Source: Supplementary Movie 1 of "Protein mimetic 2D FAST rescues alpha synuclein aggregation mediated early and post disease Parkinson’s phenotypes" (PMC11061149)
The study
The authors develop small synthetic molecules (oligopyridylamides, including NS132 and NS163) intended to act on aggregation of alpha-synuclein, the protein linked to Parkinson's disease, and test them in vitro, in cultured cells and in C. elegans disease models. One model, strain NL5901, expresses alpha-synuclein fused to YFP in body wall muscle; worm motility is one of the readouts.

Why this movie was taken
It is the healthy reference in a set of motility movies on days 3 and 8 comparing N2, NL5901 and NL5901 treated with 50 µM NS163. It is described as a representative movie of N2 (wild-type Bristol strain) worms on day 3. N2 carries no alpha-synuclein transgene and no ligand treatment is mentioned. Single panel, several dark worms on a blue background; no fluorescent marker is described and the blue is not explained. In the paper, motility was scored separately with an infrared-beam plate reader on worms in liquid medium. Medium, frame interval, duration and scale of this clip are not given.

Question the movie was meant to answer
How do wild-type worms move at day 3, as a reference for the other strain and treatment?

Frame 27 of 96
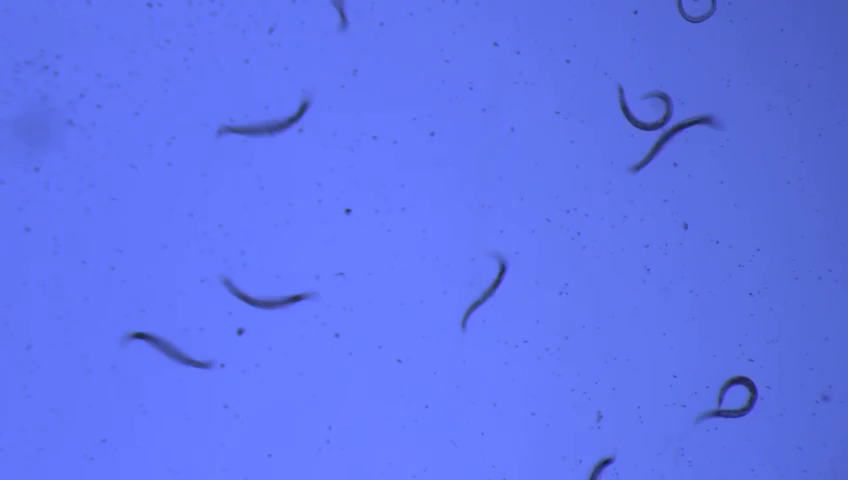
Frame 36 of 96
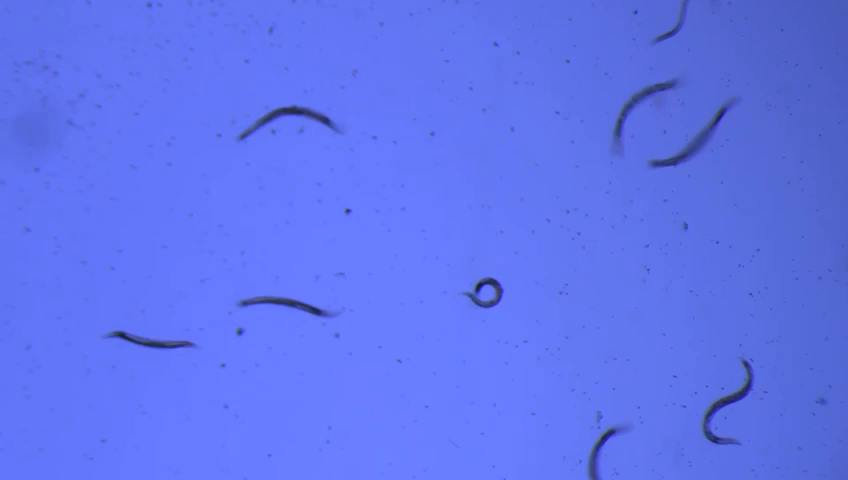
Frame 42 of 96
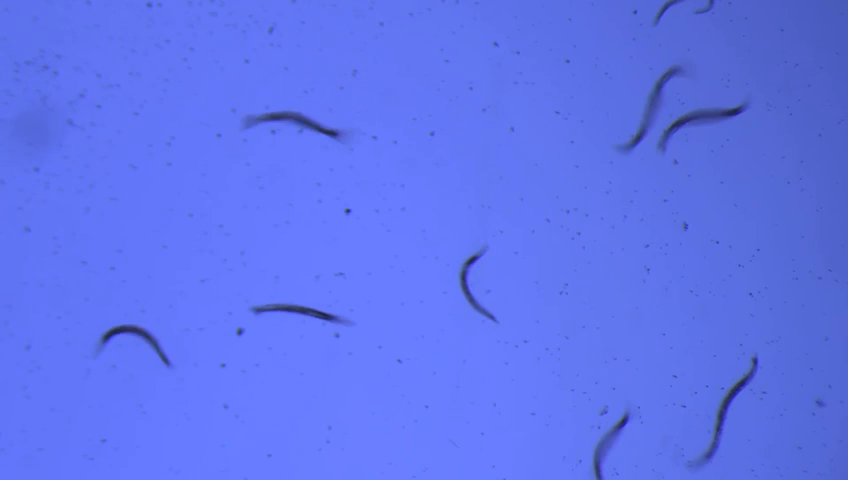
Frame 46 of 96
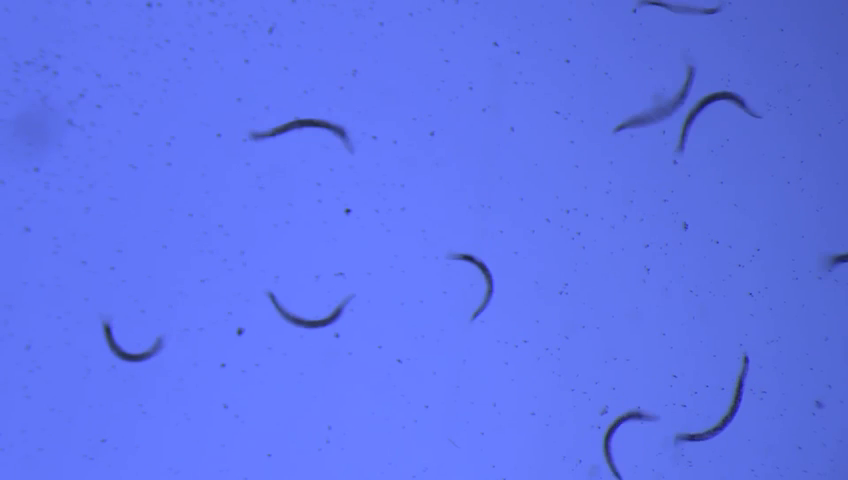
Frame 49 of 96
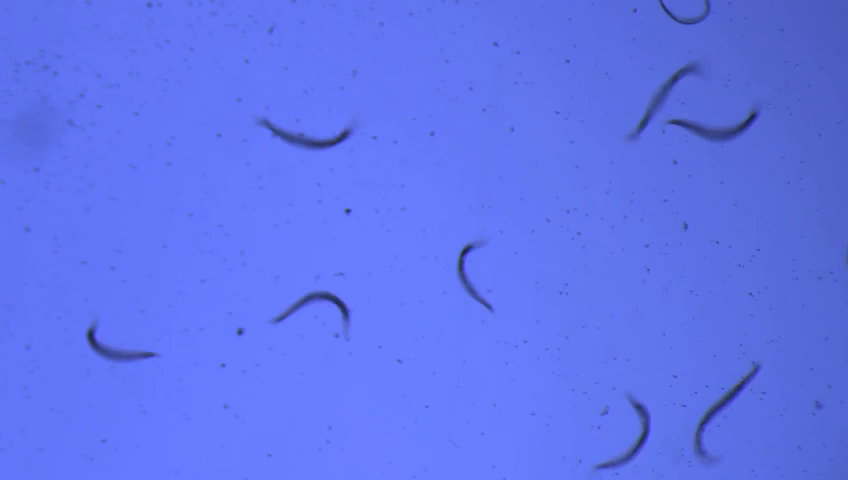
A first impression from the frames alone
Each coil seems to turn the swimmer further in the same direction, so coils may act as steering manoeuvres. The frames show three coils to the same body side (closed near frames 36, 71 and 84). Each starts as a hook at the leading end and opens with a counter-bend from that end. By eye, the body axis differs after each coil: obliquely upward with the upper end leading before the first, near vertical by frame 44, near horizontal with the left end leading by frame 77, and pointing down-left by frames 90-91. All these steps turn the same way, toward the side the leading end coils to. The notes treat the coils mainly as delayed switching to the opposing muscle. A cumulative turn suggests a functional, omega-like turn adapted to liquid. Linking the coil to steering is inference; omega turns reorienting crawling worms is established.

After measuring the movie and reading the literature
Swimming worm turns each time it coils
A healthy swimming worm rotates about 33 to 77 degrees toward the side it curls to during each of three coils and keeps its course in between, which looks like the known omega turn, but neighbouring worms coil to either side or turn just as far without coiling, so deliberate steering is not shown.

The first reader saw that a wild-type worm points in a new direction after each of three coils, and that the changes add up. The pixels agree. The worm heads up and to the right (52-65 degrees), upward after coil one (99-103), left after coil two (167-171) and down-left after coil three (205-217). The steps are 33, 77 and 34 degrees, three of three toward the side the head hooks to, while equal intervals between coils give only -12 to +7. Dark head, bend-wave direction and travel agree on which end leads.

The steering claim fares less well, and what speaks against it comes first. Whether coils go to the ventral side, or toward any goal, could not be tested. Two neighbours curve by more than 100 degrees without coiling, and coil-free worms reach 37 degrees over comparable times, so only the second of the three coils lies outside that range, although changes as large as the other two are rare (3% and 2%). The upper-right worm bends to alternating sides, +42, +16, -48 and +7 degrees, and its turns largely cancel. A fixed-window measure shrinks two of these to +3 and -12.

What holds is a link between side and turn. In the three coiling worms of this movie, nine of nine deep bends turn the animal to the bent side, six of nine by more than 30 degrees (postures). In Movie 2 one worm shows six of six same-side bends with steps of 19 to 73 degrees, but the pooled count there is 24 of 30. Five of the six exceptions are out of plane, broken or close to another worm; one is a clear counterexample. Movie 4 gives one of two, both small, and Movie 3 could not be scored.

The best reading is an omega-type turn made in liquid. That the deep bend itself causes the rotation is inferred; delayed switching to the opposing muscle, with rotation as by-product, fits equally well. Three same-side coils happen by chance one time in four.

The source paper plots only motility scores (Fig. 6, Supplementary Figs 22 and 24). Head-led coils that reorient crawling worms (PMC5030097), worms swimming with omega turns (PMC9798981) and curling in swimming N2 (PMC4102393) are in print. A 2009 paper on turning in swimming worms could not be opened. A sound observation of a known behaviour; only the runs of same-side coils remain open.

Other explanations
1. Delayed switching to the opposing muscle, rotation a mechanical by-product (compatible with the best explanation, about 50% as its cause). For: coils are held for several frames and open head-first with a counter-bend. Against: nothing here; cannot be separated from a turning command.
2. Ordinary drift coinciding with coils (about 15%). For: coil-free worms reach 37 deg over equal lags, so 2 of 3 coils of worm 7 are inside the range. Against: worm 7 itself stays within -12 to +7 deg between coils, and all three steps fall on coils.
3. Head/tail misassignment (under 5%) for worm 7: three cues agree. Higher risk in worms 2 and 8, where darkness failed and wave direction and travel were used.
4. Roll about the long axis or out-of-plane motion (about 15%): the same screen side is seen, the same body side is inferred.
5. Spliced or repeated frames: frame differences show no repeated frame; a 5-frame rhythm in them has no established cause.

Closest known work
Nearest opened: PMC5030097 (passages; eLife 2016). Same: coils start at the head and reorient the worm, omega turns to the ventral side; delta turns over-turn to the dorsal side. Differs: crawling on agar; mean escape turn 0.9 pi, not 33-77 deg.
PMC9798981 (passages): C. elegans 'randomly swimming with the omega turns'; an omega turn switches directionality. Same: turn in an unguided worm in liquid. Differs: no per-coil side test in the passages read.
PMC4102393 CeleST (passages): swimming worms 'can sometimes stop and curl up' into an O or 6; curling is scored as percent time and rises with age. Same: the coil itself in swimming N2. Differs: no heading per curl in the passages read.
PMC2724359 (Srivastava, Clark, Samuel 2009, stochastic turning behavior of swimming C. elegans): cited; not in the open collection, unread; by its title the most likely to hold this result.
PMC7478975, PMC2834598 (abstracts only): swimming and quiescence.
Left as new at most: a run of same-side coils with a step at each, in one worm here and one in Movie 2.

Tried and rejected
Darkness alone as head marker: wrong for worms 2 and 8 (a check against 18-20, 22); replaced by bend-wave direction. Automatic table: merged coils 2 and 3 of worm 7 (+125 deg). Movie 2 pooled: 24 of 30 same side, mean +19, sd 57 deg. Its 6 opposite events were all inspected: worm 0 frames 16-38 and worm 1 frames 167-194 have out-of-plane postures or gaps; worm 1 frames 68-69 and 85-96 and worm 17 frames 199-201 touch or overlap another worm or lie next to such frames; worm 1 frames 60-63 (41 deg opposite) is a clear deep bend within rapid alternating bends and stands as a counterexample, though its 8-frame windows include neighbouring deep bends. The 24 same-side events were not all inspected, so this pool is weak. Movie 2 worm 9 (-182 deg): exit ambiguous. Movie 3 worms 3 and 4 left out: wave direction weak or changing. Bends of 150-200 deg in the main movie show little (7 of 12 same side, mean +8 deg).

